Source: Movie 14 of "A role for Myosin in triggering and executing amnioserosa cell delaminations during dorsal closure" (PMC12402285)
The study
The authors film living Drosophila embryos during dorsal closure and ask how single cells leave the amnioserosa, an extra-embryonic epithelium, testing Myosin activity, endocytosis and caspases.

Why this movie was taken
To perturb endocytosis in only some cells, next to unperturbed neighbours. Genotype ECad:GFP; prd-GAL4/UAS-NLS:mCh; UAS-Rab5DN. Green is E-cadherin (cell junctions). Red is nuclear mCherry, marking the cells where prd-GAL4 drives dominant-negative Rab5; it is expressed in alternate segments of epidermis and amnioserosa. Single panel, dorsal side, confocal projection. The clock runs from -50 to 160 min, about 2 min per frame; 0 min is when the two posterior spiracles first meet at the dorsal side. Scale bar 10 µm.

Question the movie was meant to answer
How do red (Rab5DN) and unmarked amnioserosa cells compare in apical area and in whether they leave the tissue?

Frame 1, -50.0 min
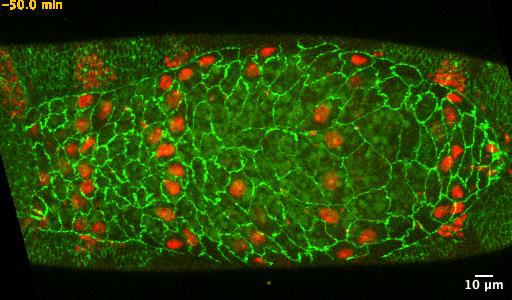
The amnioserosa, a single layer of large, flat cells, still spans a broad dorsal gap between the two epidermal flanks, so closure has far to go. ECad:GFP outlines its large cells against the much smaller, densely packed epidermal cells. In wild-type embryos, closure is driven by pulsed actomyosin contraction of amnioserosa cells, together with an epidermal actin cable and, later, zippering at the canthi. A minority of amnioserosa cells delaminate, shrinking apically and dropping out of the layer. A shrinking cell must dispose of apical membrane and junctional E-cadherin, and Rab5 acts in the early endosomal step of that uptake. Dominant-negative Rab5 should therefore hinder constriction and exit, while unmarked neighbours in the same sheet serve as internal controls.

The mCherry nuclei form transverse bands across the amnioserosa, several in line with labelled epidermal patches, as expected for paired-driven expression. Cell size already varies by region: broad cells with fairly straight, thin junctions lie toward the posterior centre, while many anterior and peripheral cells are smaller with wavy borders, probably slack membrane under low tension. Marked cells occur in both settings, so position must be separated from genotype. One frame cannot show whether Rab5DN has changed area, or which cells will leave.

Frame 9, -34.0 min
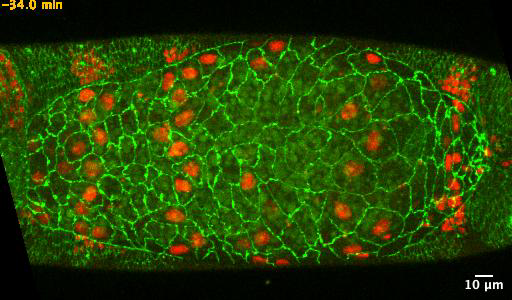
The amnioserosa is redistributing along its length rather than closing: the gap stays about as wide, while the posterior-central cells shift toward the posterior canthus. Their marked nuclei move roughly 10–20 µm, whereas the hindmost labelled band barely moves, so the cells between are squeezed into narrow strips running across the embryo. Over the same minutes many anterior cells lose their wavy outlines and become more open polygons. This fits the earlier reading of slack membrane: the anterior sheet is probably being stretched as posterior cells contract, or carried by yolk and tissue movement beneath. Junction straightening may also involve endocytic removal of excess membrane, but it is seen around marked and unmarked cells alike, so pulling alone could explain it.

The anterior epidermal margin also reads as a smoother curve, consistent with tension along the leading edge. Posterior-central Rab5DN cells remain broad, but so do nearby unmarked cells, and both types narrow near the canthus. Position still outweighs genotype, and I see no clear delamination.

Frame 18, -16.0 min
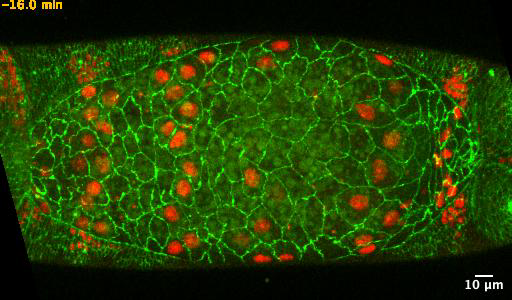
The amnioserosa is still deforming along its length more than it is closing. The broad posterior Rab5DN cells travel another 10–15 µm toward the posterior canthus, while the mid-dorsal marked nucleus hardly moves, so the mostly unmarked cells between them are drawn apart by roughly a fifth. The posterior canthus advances only slightly forward, and the cells ahead of it are compressed from both sides into thin transverse strips. Junction straightening now spreads into central and lateral cells, which become more open polygons, supporting the idea that slack membrane is being pulled out. Yolk or tissue flow beneath could still do the pulling.

In the hindmost band, one small marked nucleus has separated from its neighbour and now lies against concentrated E-cadherin. This could be an early constricting cell, or crowded junctions overlapping it in projection; exit is not shown. The large posterior Rab5DN cells stay broad beside equally broad unmarked cells, so no genotype difference is evident yet.

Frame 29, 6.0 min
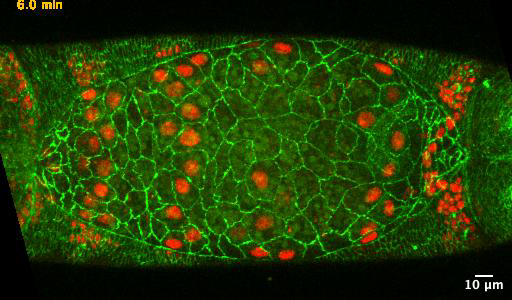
The posterior amnioserosa is now compressing between two opposed movements. Its broad cells still creep backward, while the hindmost Rab5DN band moves forward by roughly 10 µm along with a smaller advance of the canthus. Several marked cells ahead of that band crowd together, and two of their nuclei look distinctly smaller, perhaps squeezed or turned on edge. One neighbour develops a haze and curved lines of E-cadherin around its nucleus. Impaired endocytosis could leave excess cadherin-bearing membrane there, but similar curved lines and fine mesh appear near the posterior amnioserosa in sibling embryos that should lack Rab5DN. A buckling surface or a deeper epithelium showing through therefore fits better.

The mid-dorsal marked nucleus, nearly stationary before, now also shifts about 5 µm backward, and two adjacent anterior marked nuclei separate, so stretching probably extends farther forward. The anterior canthus advances slightly, but the gap's mid-width barely changes.

The suspected early constricting cell in the hindmost band keeps its nucleus, now realigned with its neighbours, which favours crowding over exit. No clear delamination is visible in either genotype.

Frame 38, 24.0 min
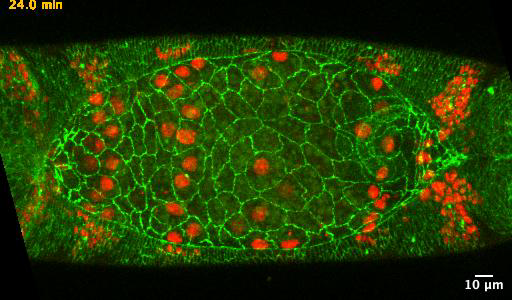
Closure has now begun across the width. The mid-gap narrows by roughly a tenth (about 120 to 108 µm), and Rab5DN-marked epidermal patches newly appear beside the amnioserosa as the flanks are drawn dorsally. Both canthi advance, and the posterior marked epidermal patches converge. The largely unmarked cells between them collapse from an open mesh into a dense E-cadherin tangle, consistent with zippering and junction crowding, though individual exits cannot be resolved.

The backward creep reverses: several posterior Rab5DN nuclei move about 4–5 µm forward, while the foremost band moves backward and inward, so both ends now converge. Inward amnioserosa contraction plus leading-edge tension is the likely drive.

The E-cadherin arcs strengthen and sweep across several cells, favouring a folded or bulging sheet over cadherin retention in one cell. In the hindmost Rab5DN band, fewer nuclei are separable, probably through overlap. One lateral marked nucleus looks lobed; fragmentation or an underlying cell is possible. Across the central sheet, where outlines can be traced, Rab5DN cells are broader than unmarked ones (median about 220–235 against 130–145 µm²), including the anterior row compared with unmarked cells on both sides. That fits poor removal of apical membrane, though a size difference present before expression cannot be excluded.

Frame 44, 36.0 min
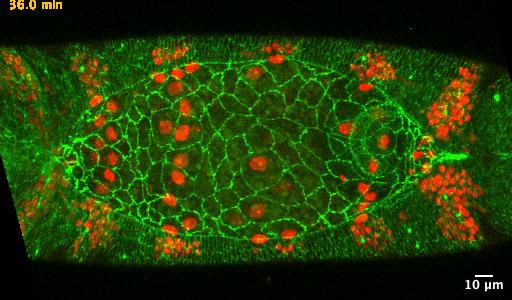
Closure continues at a steady pace, with lateral narrowing and zippering together. The mid-gap shrinks from about 108 to 100 µm and the anterior canthus advances roughly 5 µm. Behind the hindmost Rab5DN cells, the dense E-cadherin tangle condenses into a short, straight streak as the flanks converge, probably amnioserosa remnants and seam junctions packed together. The hindmost marked nuclei crowd into the canthus without clear exit. Several marginal marked nuclei flatten along the epidermal edge, consistent with squeezing.

The E-cadherin arcs now form near-concentric rings around one marked nucleus, while a neighbouring marked nucleus slides about 10 µm forward out of them. That favours a domed sheet or a deeper epithelium, perhaps gut, over retained cadherin.

The "lobed" lateral nucleus stays intact, while a small mCherry body appears beside it and moves several micrometres away, so debris, possibly carried by a macrophage, fits better than fragmentation. Central cells of both kinds are still open, but the Rab5DN ones keep apices about twice as large as the unmarked ones (median about 225 against 115 µm²).

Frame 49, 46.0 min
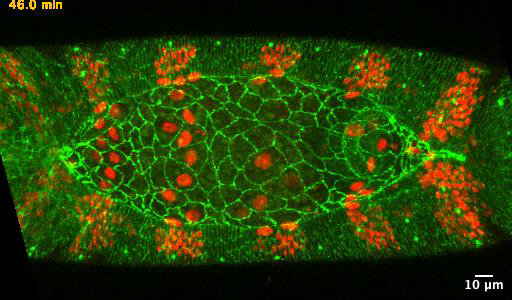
Closure speeds up: the mid-gap narrows from about 100 to 87 µm in 10 min, roughly double the earlier rate, while the anterior canthus hardly moves. Lateral narrowing therefore dominates, probably through amnioserosa contraction plus pull from the leading edge. Marginal Rab5DN cells are being pressed against the epidermis, where their nuclei flatten and line up with the marked epidermal patches.

Amnioserosa cells ahead of the posterior canthus are squeezed into narrow transverse strips, and the hindmost marked nuclei collapse into a short cluster. A small mCherry body appears late between this cluster and the ringed nucleus. It could be a fragment of a dying or delaminated cell, but no exit is resolved there.

The marked nucleus that had cleared the E-cadherin rings now slides about 6 µm back, into overlap with them, and looks dimmer and hazier. Such independent movement favours a separate, overlapping epithelium, possibly gut, over a dome in the amnioserosa itself.

The genotypes differ clearly in apical size: the anterior-row Rab5DN cells cover about 160–240 µm², while most well-outlined unmarked cells on either side cover 65–150 µm². The mid-dorsal Rab5DN cell, at roughly 400 µm², is about twice its largest unmarked neighbour. Two narrow unmarked cells, one on each side of that row, shrink fast (about 105 to 65 and 65 to 30 µm²) and may be starting to leave.

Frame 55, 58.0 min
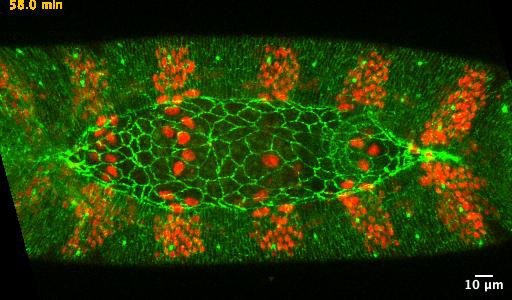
The amnioserosa is now contracting mainly across the embryo: the mid-gap falls from about 87 to 63 µm in 12 min, faster again, while both canthi advance only slightly. Central cells flatten toward the body axis and more marked epidermis is drawn dorsally.

Two unmarked cells are leaving the sheet. Just behind the anterior Rab5DN row, one narrow cell shrinks from about 65 to 25 µm² as its neighbours' junctions converge on a star-shaped rosette, the pattern made when neighbours close over a vanishing apex. Ahead of that row, a second dwindles to a bright junction knot. Neither shows an mCherry nucleus as it shrinks. The mCherry speck at the rosette's centre lay inside the adjoining marked cell at first and drifted to its border, so it is probably debris and does not mark the exiting cell.

The Rab5DN nuclei in that row crowd together but persist, and marked cells still average about 165 µm² against 75 µm² for unmarked ones. That fits weaker constriction and resistance to exit, although two exits are too few to prove it. Behind the mid-dorsal cell, a faint marked nucleus shrinks to small specks while its cell keeps a broad apex, so nuclear movement or breakdown fits better than exit. The posterior E-cadherin rings become less distinct as their marked nuclei draw together.

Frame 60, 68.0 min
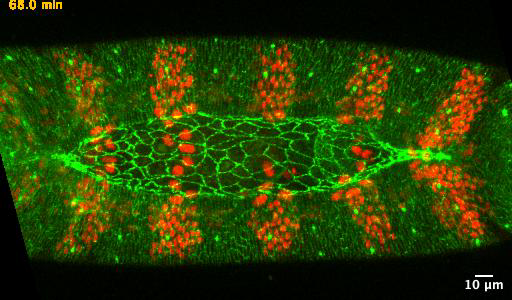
The amnioserosa keeps narrowing across the embryo, the mid-gap dropping from about 63 to 44 µm in 10 min, close to the previous rate. The posterior canthus now advances about 6 µm, so zippering adds to contraction. Unmarked cells flatten along the body axis.

Both unmarked exits finish. The rosette persists against the anterior Rab5DN row and loses its regular star shape, as expected when neighbours rearrange after an exit, and its mCherry speck disappears. Ahead of the row, the second cell's last apical trace goes by about 66 min, leaving its neighbours meeting at one thickened junction. The row's five central marked nuclei all remain, pressed into a tighter transverse file: crowding without visible exit.

The mid-dorsal Rab5DN nucleus becomes narrower, irregular and dimmer. Compression, tilting or early descent could explain this, and I see no rosette around it. Behind it, a new compact mCherry body travels about 10 µm forward, faster than nearby junctions, probably debris beneath the sheet, perhaps inside a macrophage.

The posterior rings resolve into a fine, sharp-fronted E-cadherin mesh that also moves forward, strengthening the deeper-epithelium reading.

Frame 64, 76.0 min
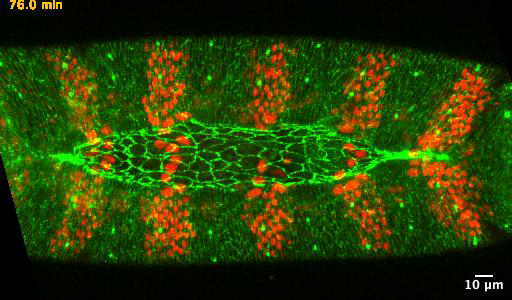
The amnioserosa keeps contracting across the embryo, but more slowly: the mid-gap falls from about 44 to 34 µm in 8 min. The posterior canthus zips forward another 6–7 µm, so end-joining now takes a larger share, and unmarked cells along the margin flatten into thin strips.

The anterior Rab5DN row moves several micrometres forward and its nuclei pack more closely, yet all its central nuclei remain. These cells tolerate strong narrowing without visible exit, although most unmarked neighbours are also simply flattening, so persistence alone does not separate the genotypes. The mid-dorsal Rab5DN nucleus persists too, smaller but still well marked with no convincing rosette around it, so compression or tilting fits better than completed descent.

Just behind it, a dim mCherry nucleus stretches along the body axis while the small compact body moves independently toward the midline. The dim one may be a deeper or flattening cell, and the compact one still reads best as debris. The posterior E-cadherin mesh keeps advancing, roughly in step with the canthus.

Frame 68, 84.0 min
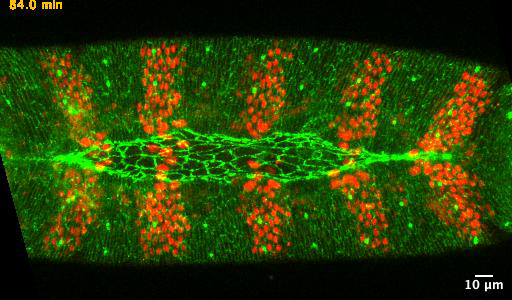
Closure is now shifting toward zippering at both ends. The mid-gap narrows from about 34 to 26 µm in 8 min, slightly slower than before, while the posterior canthus advances about 8 µm and the anterior one, long sluggish, about 6 µm. Marked nuclei at both ends are packed into the converging E-cadherin seams, where overlap hides any exits.

The amnioserosa between them flattens into narrow, lengthwise cells, marked and unmarked alike. The anterior Rab5DN row keeps its central nuclei, squeezed closer together. The mid-dorsal Rab5DN nucleus turns from lying across the embryo to lying along it, without losing brightness, which supports compression over descent. Strong apical narrowing therefore still occurs with Rab5DN, probably partly imposed by neighbours.

The dim nucleus behind it persists, and the compact mCherry body now travels forward with the nearby sheet, weakening the earlier macrophage suggestion. A fine E-cadherin mesh now shows beyond the posterior amnioserosa margin, apparently under the epidermis, strengthening the deeper-epithelium reading.

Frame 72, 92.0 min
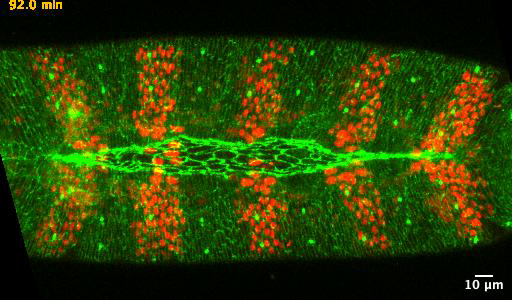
The amnioserosa keeps contracting across the embryo while both ends zip. The mid-gap falls from about 26 to 20 µm in 8 min, and each canthus advances roughly 6 µm or more. Its cells are now lens-shaped along the body axis, marked and unmarked alike, and E-cadherin thickens along both margins as junctions pack together.

In the anterior Rab5DN row, all the marked nuclei persist. They flatten and slide from a loose zigzag into two tight stacks, so the narrowing is absorbed by squeezing and rearrangement, without visible exit. At the anterior canthus, a few marked nuclei vanish from view as the seam passes over them, probably buried beneath it; delamination there cannot be excluded.

The mid-dorsal Rab5DN nucleus thins but stays bright. The dim nucleus behind it nearly fades out, which fits a cell sinking or breaking down, though no rosette marks an exit. The compact mCherry body closes on the mid-dorsal nucleus by only about 3 µm, which squeezing of the shared sheet could produce.

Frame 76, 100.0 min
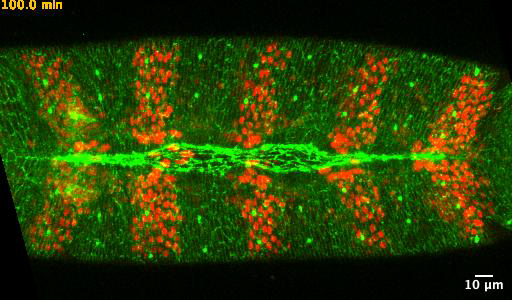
The remaining amnioserosa is closing mainly by collapse of its anterior end. The anterior canthus advances roughly 20 µm in 8 min, far faster than before, while the posterior one advances only a few micrometres. Ahead of the Rab5DN row, separate margins and flattened cells merge into a dense E-cadherin cord, probably because the leading edges are now close enough for filopodia to engage and zip over a broad stretch. That cord hides how its cells leave.

The opening also becomes two-lobed: it is about 10 µm across at the mid-dorsal Rab5DN cell but about 15 µm on either side. The opening does not pinch at the anterior Rab5DN row, so the transgene alone does not explain the waist; local margin pull or contact is likelier.

All the anterior row's separable nuclei persist, shifting into a slanted zigzag. The mid-dorsal nucleus thins along the margin, with no visible exit. The compact mCherry body draws a further 2 µm or so closer to it, again no more than compression of the sheet would give.

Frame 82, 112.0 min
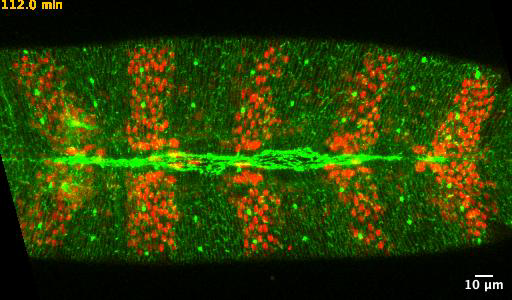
The amnioserosa is in its final compression, with closure slowing: the two wider lobes narrow from about 15 to 11–12 µm in 12 min, and the waist from about 10 to 8 µm. Junctions of marked and unmarked cells collapse toward one E-cadherin cord, so apical areas can no longer be compared reliably.

Well behind the opening, the continuous cord breaks, leaving a gap of roughly 10 µm just ahead of the hindmost marked epidermis. The epidermal seam is probably maturing there as packed amnioserosa remnants sink or are cleared; individual exits are not resolved.

In the anterior Rab5DN row, the two rearmost nuclei merge into one smaller, dimmer profile, while the others persist against dense E-cadherin. Stacking or late internalization could explain this, and no rosette distinguishes them. The mid-dorsal marked nucleus flattens into a lengthwise streak but remains bright. The compact mCherry body loses its separate outline beside it, through overlap or fading, so its identity stays unsettled.

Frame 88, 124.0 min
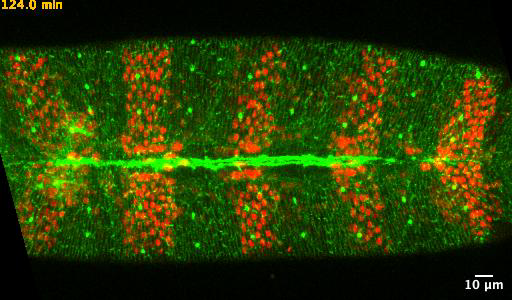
The amnioserosa is no longer exposed as a recognisable sheet. Its two remaining lobes collapse, mostly within the first 8 min, from about 11–12 µm into one E-cadherin cord roughly 5 µm wide, erasing the waist. Opposing leading edges are probably now in contact along most of the seam, with compressed amnioserosa junctions beneath or between them. Marked epidermal patches face their counterparts across it, consistent with the segment matching known from other closure studies.

The Rab5DN anterior row is reduced to an overlapping mCherry patch, and the mid-dorsal nucleus to a small streak. Both still retain signal in the cord, so these cells have not fully disappeared, but apical exit cannot be scored for either genotype.

The posterior break lengthens as the strong cord recedes forward by roughly 10 µm, supporting seam maturation or remnant internalisation. The foremost epidermal band shifts several micrometres forward, perhaps through head involution, while paired E-cadherin-rich patches beside it hardly follow, suggesting they are deeper structures.

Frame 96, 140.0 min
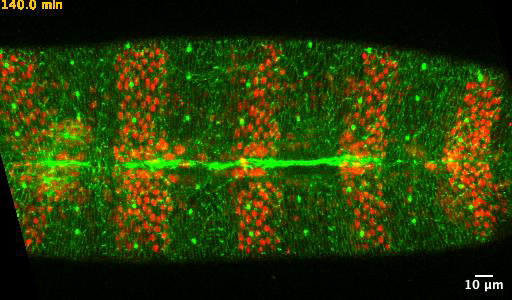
The dorsal seam is changing from a packed cord into ordinary epidermis, working inward from the ends. Between the two foremost labelled epidermal bands, the E-cadherin cord thins by about 132 min and then parts, leaving roughly 15 µm crossed by only fine junctions. Compressed amnioserosa remnants have probably sunk below the apical plane there, although stretching may help, since the foremost band moves about 5 µm forward and the next less. The posterior end of the cord hardly recedes now.

Just behind the anterior Rab5DN row the cord also weakens, and mCherry overlap within it falls to a faint haze, so some marked cells have probably left the surface or faded. The mid-dorsal signal persists. The thinned stretches lie between Rab5DN bands, hinting at slower junction clearance in marked cells, but strong cord also spans an unmarked interval, and the ends zipped earlier. In the posterior break, one marked nucleus dims to a blur, suggesting sinking or breakdown; its tissue of origin is uncertain.

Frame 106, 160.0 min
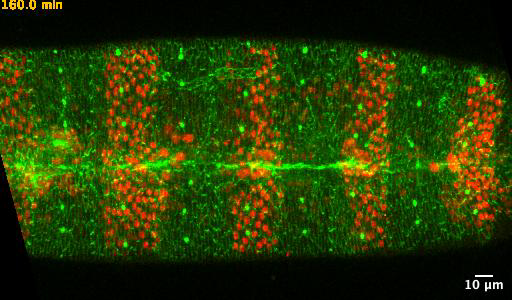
The epidermal seam is maturing along its whole length, as E-cadherin from the packed amnioserosa and joined leading edges is lost from the surface. The foremost cord dissolves into fine mesh by about 150 min, and the stretch behind the anterior Rab5DN row nearly breaks. Remnant sinking and junction turnover probably both contribute. The foremost complete epidermal band also moves about 5 µm forward while posterior bands stay put, so stretching may help.

Clearance is clearly uneven: seam E-cadherin falls by more than half in the two central unmarked intervals but by only about 10–35% where the cord crosses Rab5DN bands, which end with roughly twice as much. Slower removal in Rab5DN cells is the likeliest reason, but marked epidermis meets there as well as buried amnioserosa, so the tissue responsible is uncertain. The paired anterior patches now drift forward as well, which weakens the claim that they hardly follow.

A fine lateral E-cadherin network sharpens, perhaps tracheal tubes. Overall, Rab5DN cells kept larger apices while they could be outlined, then narrowed strongly without a resolved exit, whereas the two resolved exits were of unmarked cells. That supports hindered constriction and exit, but so few events in one embryo cannot prove it.

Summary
Amnioserosa contraction, leading-edge pull and zippering at the canthi normally close the dorsal gap together. Here the amnioserosa first redistributed along its length: from about -50 to 6 min its broad posterior cells crept backward while anterior and central junctions straightened, probably as slack was pulled out. By 24 min the gap was narrowing, to about 108 µm at mid-width, and labelled epidermis was being drawn dorsally. Lateral contraction then dominated, taking the mid-gap to 87 µm at 46 min, 63 µm at 58 min and 44 µm at 68 min, while marked and unmarked cells flattened along the body axis and two unmarked cells left the sheet. Zippering contributed more from about 76 min. Around 100 min the anterior end collapsed rapidly into an E-cadherin cord, and by 124 min no open sheet remained. The cord then thinned and broke in places up to 160 min, as expected if amnioserosa remnants sink and junctions turn over while the epidermal seam matures.

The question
Area: Rab5DN cells were larger. Among central cells that could be outlined, the marked median was about 1.6-fold the unmarked one at 24 min and about twofold at 46 min (roughly 180 against 95 µm²), including the anterior row compared with unmarked cells on both sides. In the sibling striped movie that should lack Rab5DN, a rougher measurement gave about 135 against 105 µm², with broad overlap. Both types still shrank, and by 84–92 min both were thin, so Rab5DN hindered constriction without preventing it. This agrees with slower apical reduction under amnioserosa-wide Rab5DN (PMC3077405).

Exit: two unmarked cells shrank and vanished beside the anterior Rab5DN row, one through a rosette, between about 46 and 68 min. No marked exit was resolved, and the row kept its separable nuclei through 100 min. That supports resistance to delamination, but two events in one embryo are few, exits at the crowded canthi are hidden, and after 100 min neither area nor exit can be scored. Exit counts across embryos are needed.

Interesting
Uneven seam clearance: seam E-cadherin is similar along the cord at 124 min, but by 160 min it is roughly twofold stronger where the cord crosses Rab5DN bands than in the central unmarked intervals. The sibling striped embryo without Rab5DN shows no such excess. Slower junction removal is therefore likely, with moderate confidence from one embryo each. Rab5DN reportedly spares epidermal shape changes (PMC3077405), so buried amnioserosa is a good candidate; restricting Rab5DN to one tissue would test this.

Segmental E-cadherin spots: compact spots become conspicuous in the flanks by 68 min and, by 160 min, form rows repeating about once per segment, inside and outside labelled bands. They are probably developing sensory organs. I am fairly sure of the repeat and less sure of identity; co-image a sensory-organ marker such as Cut or 22C10.

Moving posterior network: E-cadherin arcs near the posterior amnioserosa (24–58 min) become a sharp-fronted mesh advancing forward (68–84 min), later seen apparently beneath epidermis. Similar arcs or mesh appear in sibling embryos that should lack Rab5DN, so the transgene is not required. This may be gut moving under the sheet, with moderate confidence. Deeper z-stacks with a gut marker would decide, and laser ablation could test mechanical coupling.

